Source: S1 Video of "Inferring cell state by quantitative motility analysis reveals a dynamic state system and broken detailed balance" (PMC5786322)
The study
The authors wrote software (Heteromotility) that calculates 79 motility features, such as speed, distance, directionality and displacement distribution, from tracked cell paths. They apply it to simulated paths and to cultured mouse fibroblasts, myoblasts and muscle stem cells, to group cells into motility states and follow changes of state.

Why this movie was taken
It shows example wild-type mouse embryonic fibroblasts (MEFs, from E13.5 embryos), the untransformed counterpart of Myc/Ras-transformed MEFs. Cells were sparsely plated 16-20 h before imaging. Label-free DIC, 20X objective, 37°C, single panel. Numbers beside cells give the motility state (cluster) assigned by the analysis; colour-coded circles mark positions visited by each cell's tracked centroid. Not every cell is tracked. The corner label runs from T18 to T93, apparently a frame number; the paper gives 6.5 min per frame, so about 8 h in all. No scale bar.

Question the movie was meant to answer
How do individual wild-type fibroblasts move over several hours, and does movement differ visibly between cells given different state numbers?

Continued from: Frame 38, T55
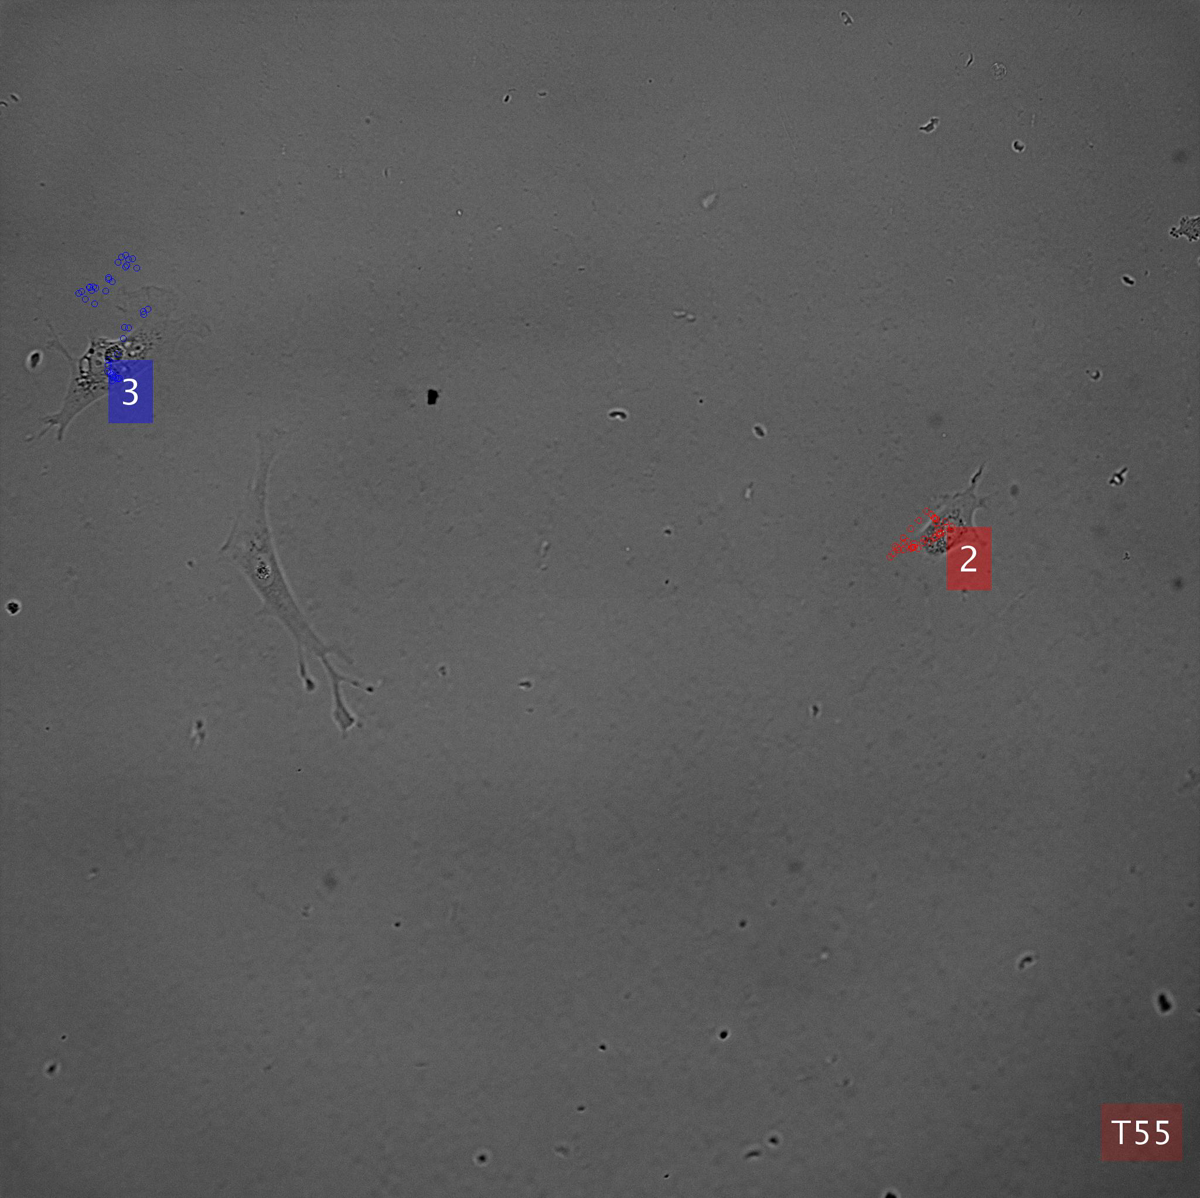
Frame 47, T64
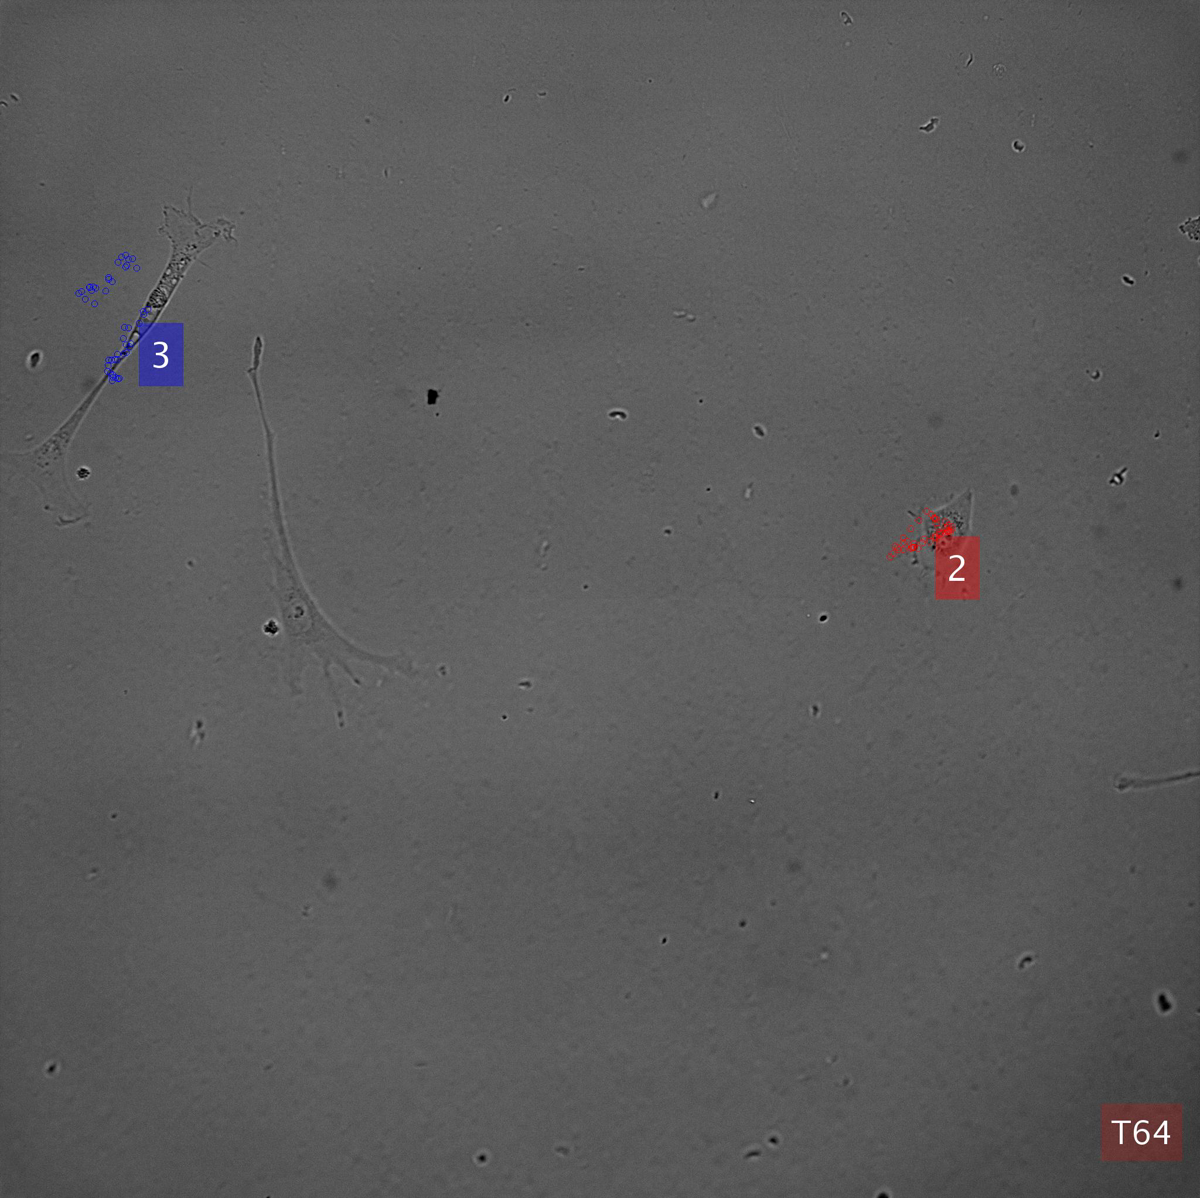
The state 3 fibroblast has entered a sustained tug-of-war. It grew ruffling sheets at both ends and became a long, taut spindle, its vesicle-filled body shifting back along its old path while a thinning shaft links it to a fan-shaped far lobe. A third arm appeared from its side, narrowed and withdrew. Probably tension between two adherent fronts suppresses side protrusions, and the end holding the body is winning, though neither has released. One end-to-end cell without rounding argues against division.

The untracked cell's nucleus kept advancing, but behind a new lamella spreading beside the branch I had credited, which shrank to thin processes. Its rear arm lengthened greatly before its fanned tip condensed, so I was wrong that adhesions behind were simply weakening.

The state 2 cell withdrew its long process and edged back over its old patch, so state 3 now travels visibly farther. A slender process from yet another cell, different from the one at the field edge since the start, has grown into view.

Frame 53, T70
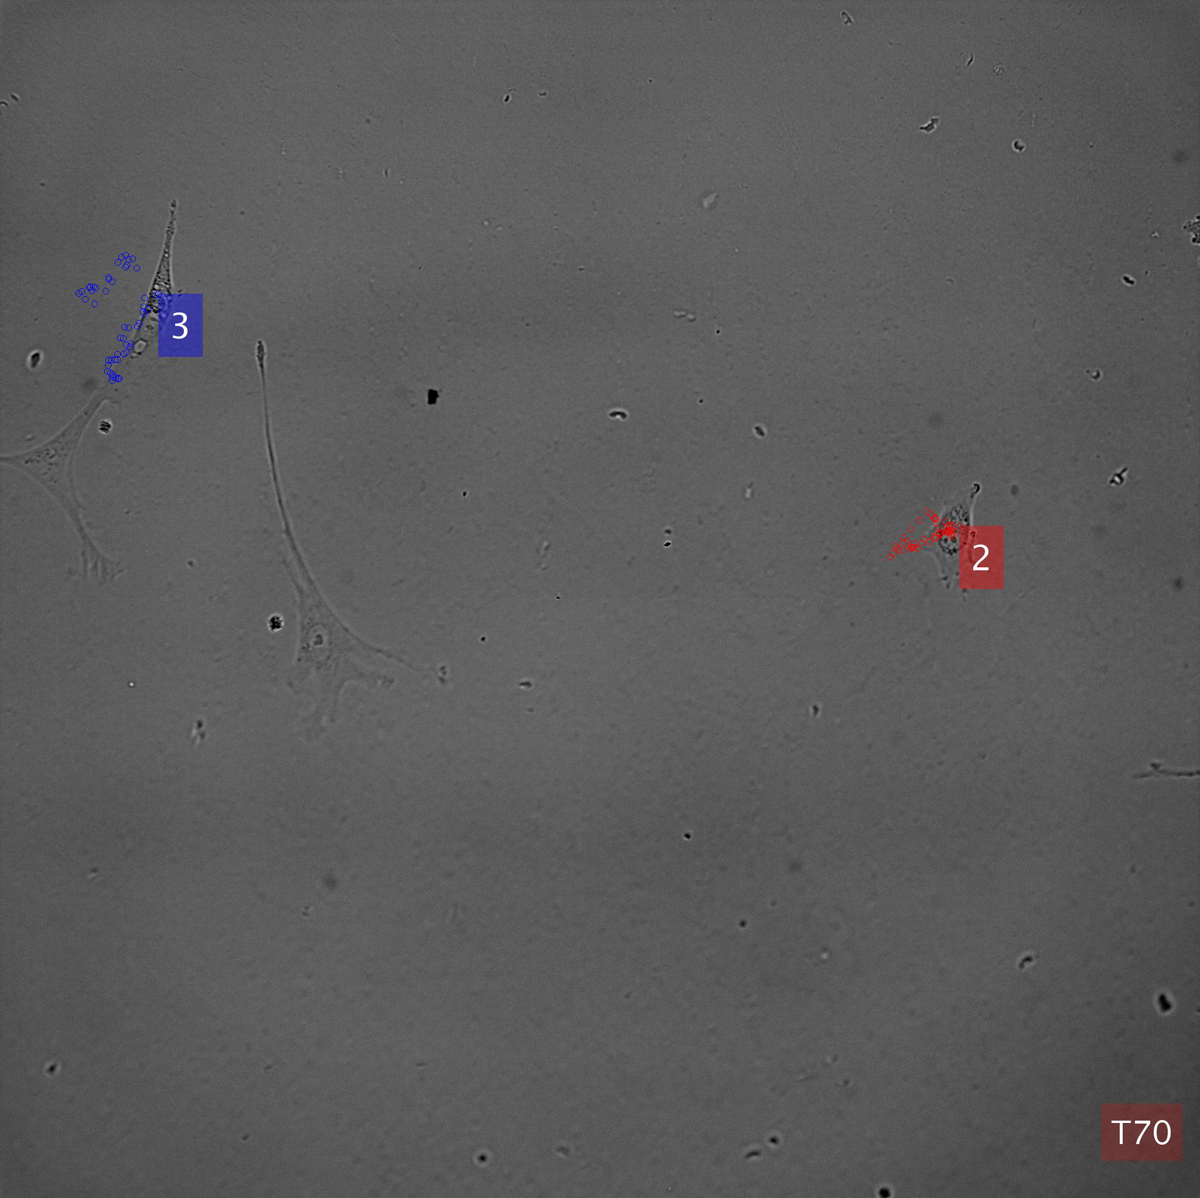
The state 3 cell's tug-of-war has gone slack without breaking. The shaft stayed narrow and taut for about half an hour, then flattened over the last two frames into a thin, low-contrast sheet that still joins the vesicle-rich body to the far lobe, with a small lamella spreading from its side. The lobe grew out of this cell as a protrusion and shows granular cytoplasm but no nucleus, so this is one cell with two adherent ends. The far end keeps pushing a finger-tipped arm outward. At the opposite end the ruffled front collapsed to a spike, revived briefly as a ruffled tip and narrowed again, and a side process came and went; with that pull weakened, tension along the shaft probably fell and let it spread. A large vacuole sits where the shaft meets the body.

The untracked cell's nucleus moved steadily forward behind a broadening lamella that replaced several thin processes. Its side arm thinned and its rear tip stayed put, so advance still stretches the cell, probably because rear adhesions outlast the pull.

The state 2 cell narrowed, drawing one corner to a dense knob, with little displacement. The slender process at the field's edge shortened and regrew with a forked tip, ending slightly withdrawn.

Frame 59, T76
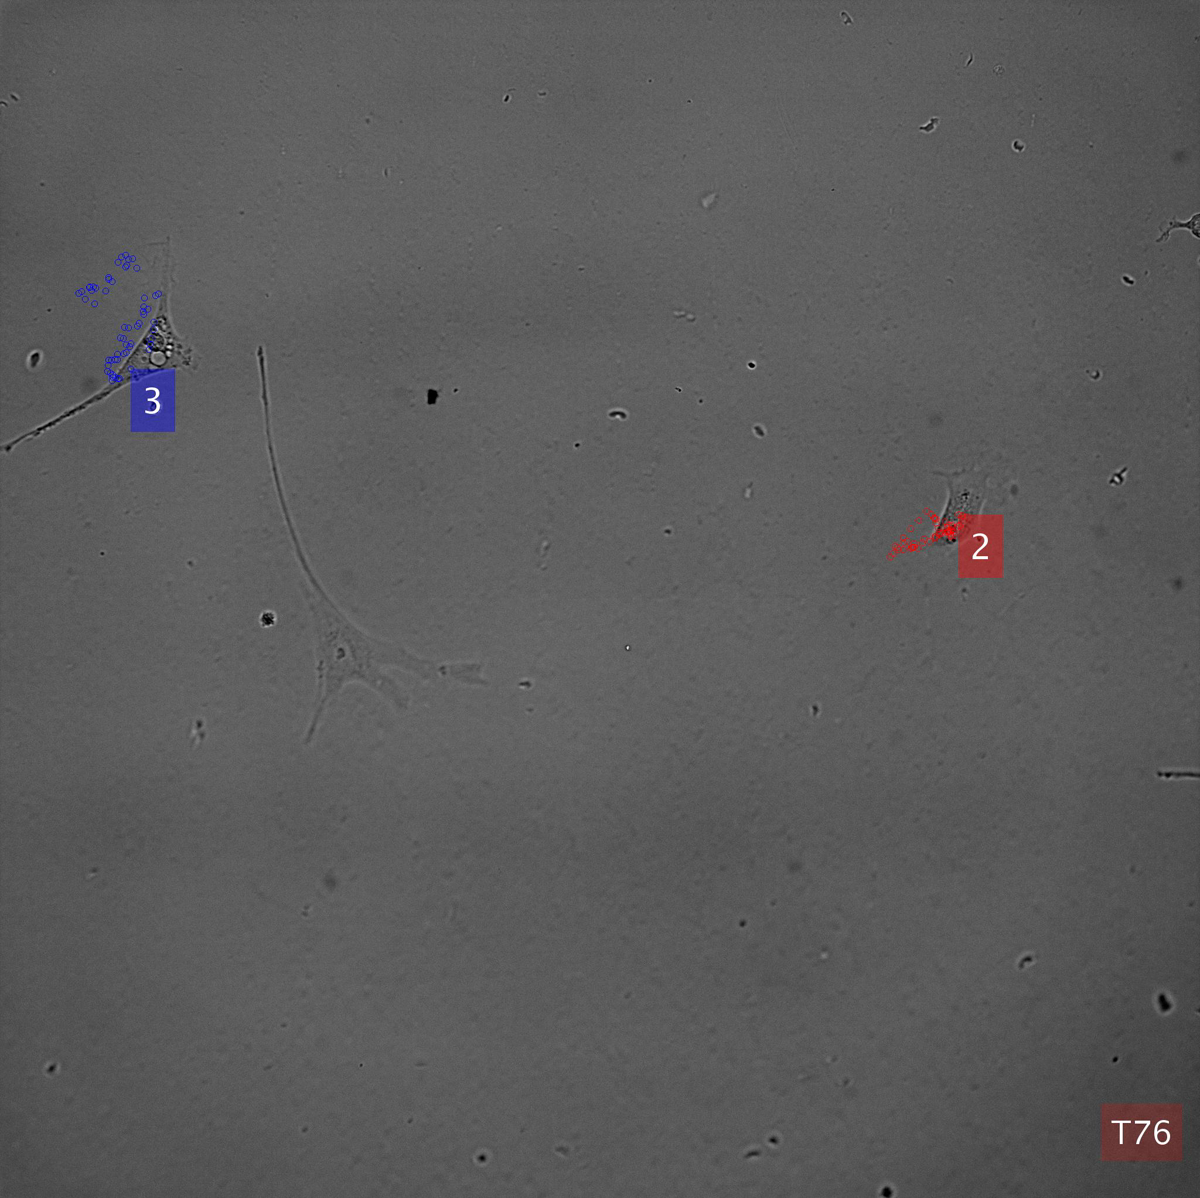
The state 3 fibroblast moved its body toward its far lobe over these 40 minutes or so while the connection between them tightened again. It first pulled in the long spike at its opposite end within one frame, and the nucleus shifted toward the lobe; later a new thin process and lamella formed at that end, with a small ruffled side edge. Meanwhile the lobe's finger-tipped arm condensed and withdrew, the thin sheet along the connection pulled in its side lamella, and the lobe collapsed into a taut, dense shaft running straight into the vesicle-filled body. Probably contraction returned once the opposite front had let go, drawing cytoplasm and membrane into a cable between the body and the remaining anchorage. Large vacuoles persist.

The untracked cell turned. Its leading lamella narrowed to a spike while the thin side arm broadened and pushed past a stationary particle on the dish, and the nucleus followed. Its rear tip still held, consistent with persistent adhesion.

The state 2 cell respread from its knobbed corner into a fan and withdrew its opposite processes; its body edged that way, a modest step so far.

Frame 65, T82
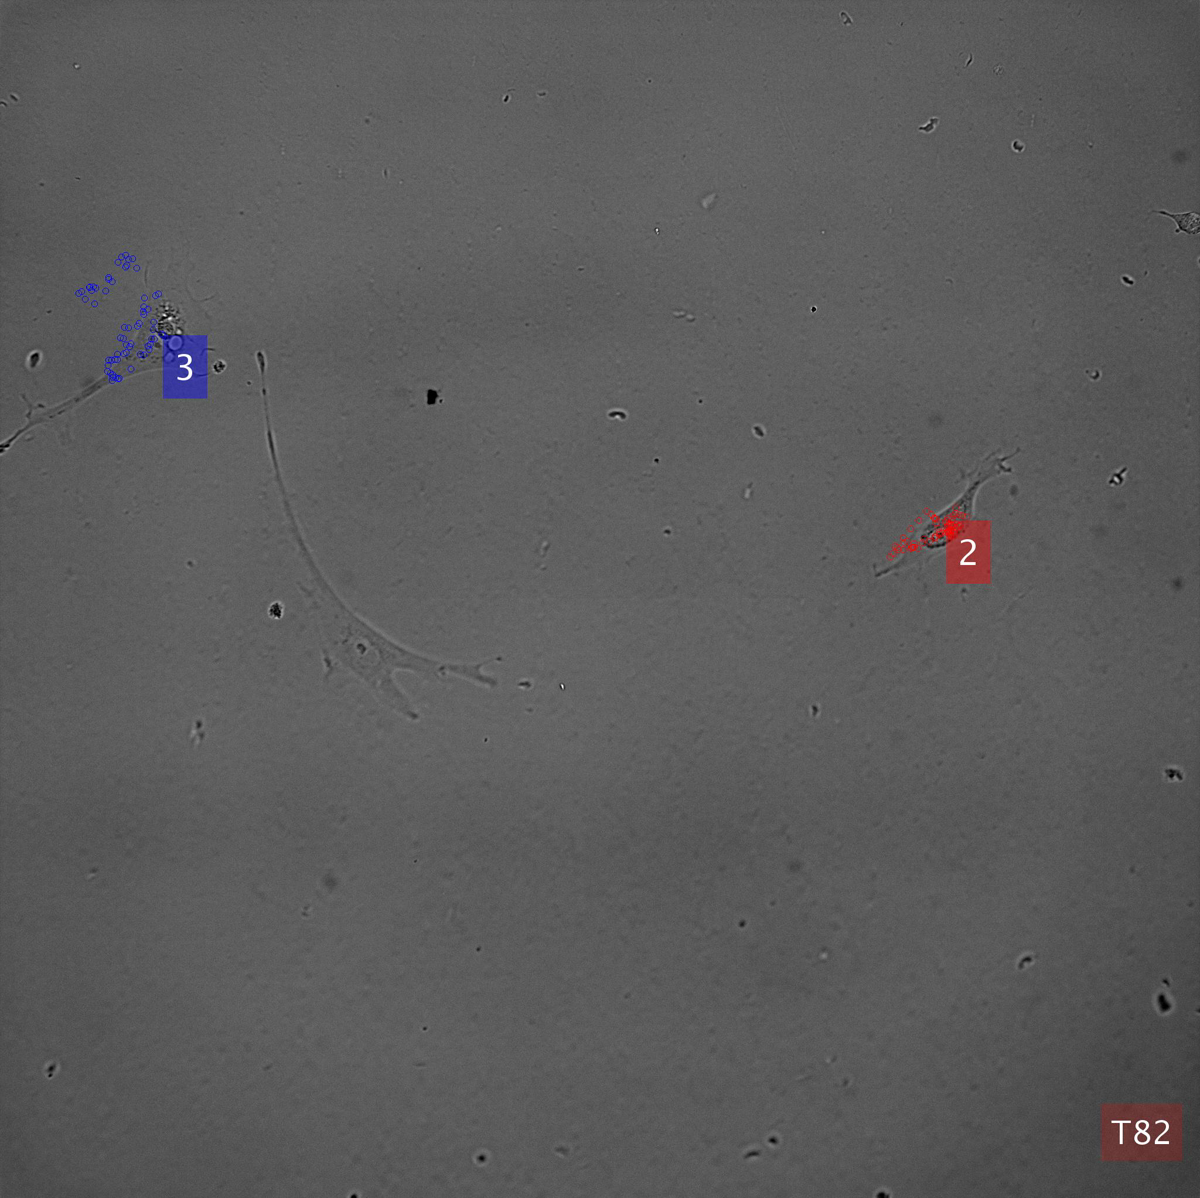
The state 3 fibroblast switched its protrusive effort back to the end away from the long shaft, though its nucleus followed only a short way. There it spread a thin lamella that reached farthest about two-thirds of the way through these 40 minutes, then quickly collapsed into ruffles and fine threads, perhaps retraction fibres. The shaft stayed connected, flattened and sprouted small side protrusions, which probably means tension along it eased. The tracked centroid shifted more than the nucleus, so part of its step reflects the change in shape.

The untracked cell completed its turn. Its former front shrank from a spike to a stub while the two arms ahead lengthened and forked or sharpened, and the nucleus moved between them. Its rear tip barely moved, but a dense swelling now travels along the rear arm toward the body; this could be cytoplasm gathering before the tail releases, or ordinary transport.

The state 2 cell widened its fan, then abruptly narrowed it to a branched process. It regrew a tail over its old path and its body slid back, so its modest step was undone. State 3 still moves more, but neither tracked cell sustains a direction.

At the field edge, the slender process of another cell disappeared in one step, leaving a beaded fragment that rounded into a dense clump; its tip was probably pinched off or left behind as the rest retracted.

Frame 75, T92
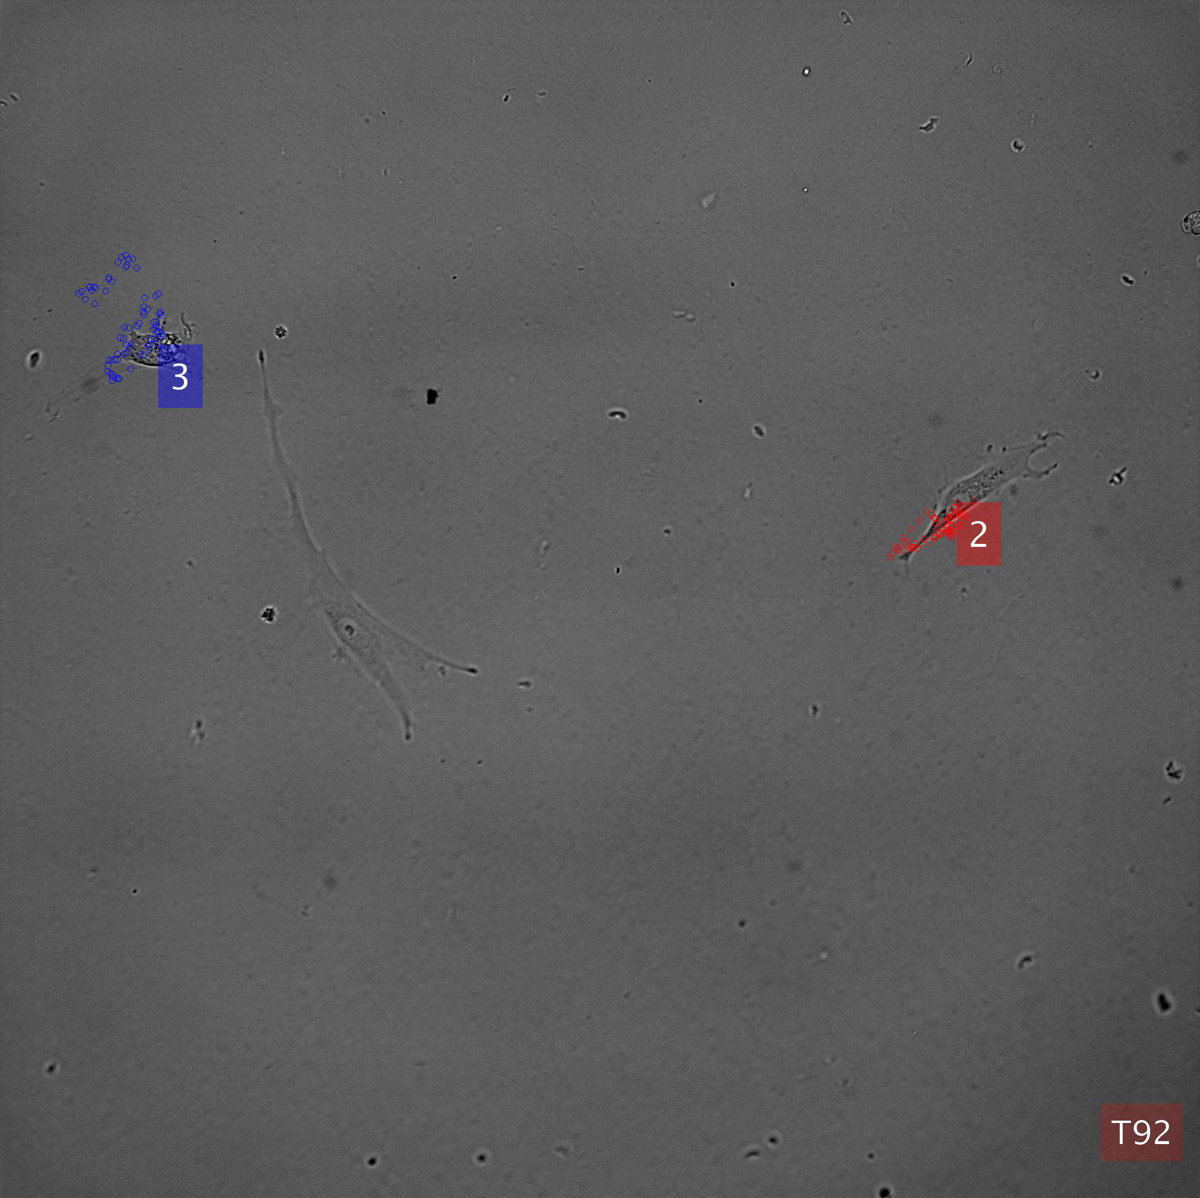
The state 3 fibroblast finally lost its long-held arm, but could not turn that freedom into a run. A thin sheet and then a narrower column pushed out the other way while the shaft became thin and beaded; the shaft then vanished within a single 6.5-minute step, at about T89, probably because its adhesions failed under tension, though its far end lay out of view. Abrupt tail release is typical of fibroblasts (PMC10881163). The opposite front outlived the shaft by only about 20 minutes and hardly lengthened. Its tip curled into ruffles holding round, clear compartments, possibly macropinosomes, before it collapsed in the last step. The body compacted and slid back, and a new thin process had begun to grow along the old shaft's side.

The untracked cell's rear arm did not release as I suggested: the dense swelling disappeared, the arm thickened and the nucleus moved slightly back toward it. One front arm condensed and shortened while the other lengthened.

The state 2 cell shortened its tail and moved its organelle-rich body behind a broadened front, though its centroid shifted less. The fourth cell, at the field edge since the start, pulled in a broad front and rounded up, cause unclear.

Over the movie, state 3 roams wider through repeated reversals and state 2 stays more local; single examples cannot establish a general difference.

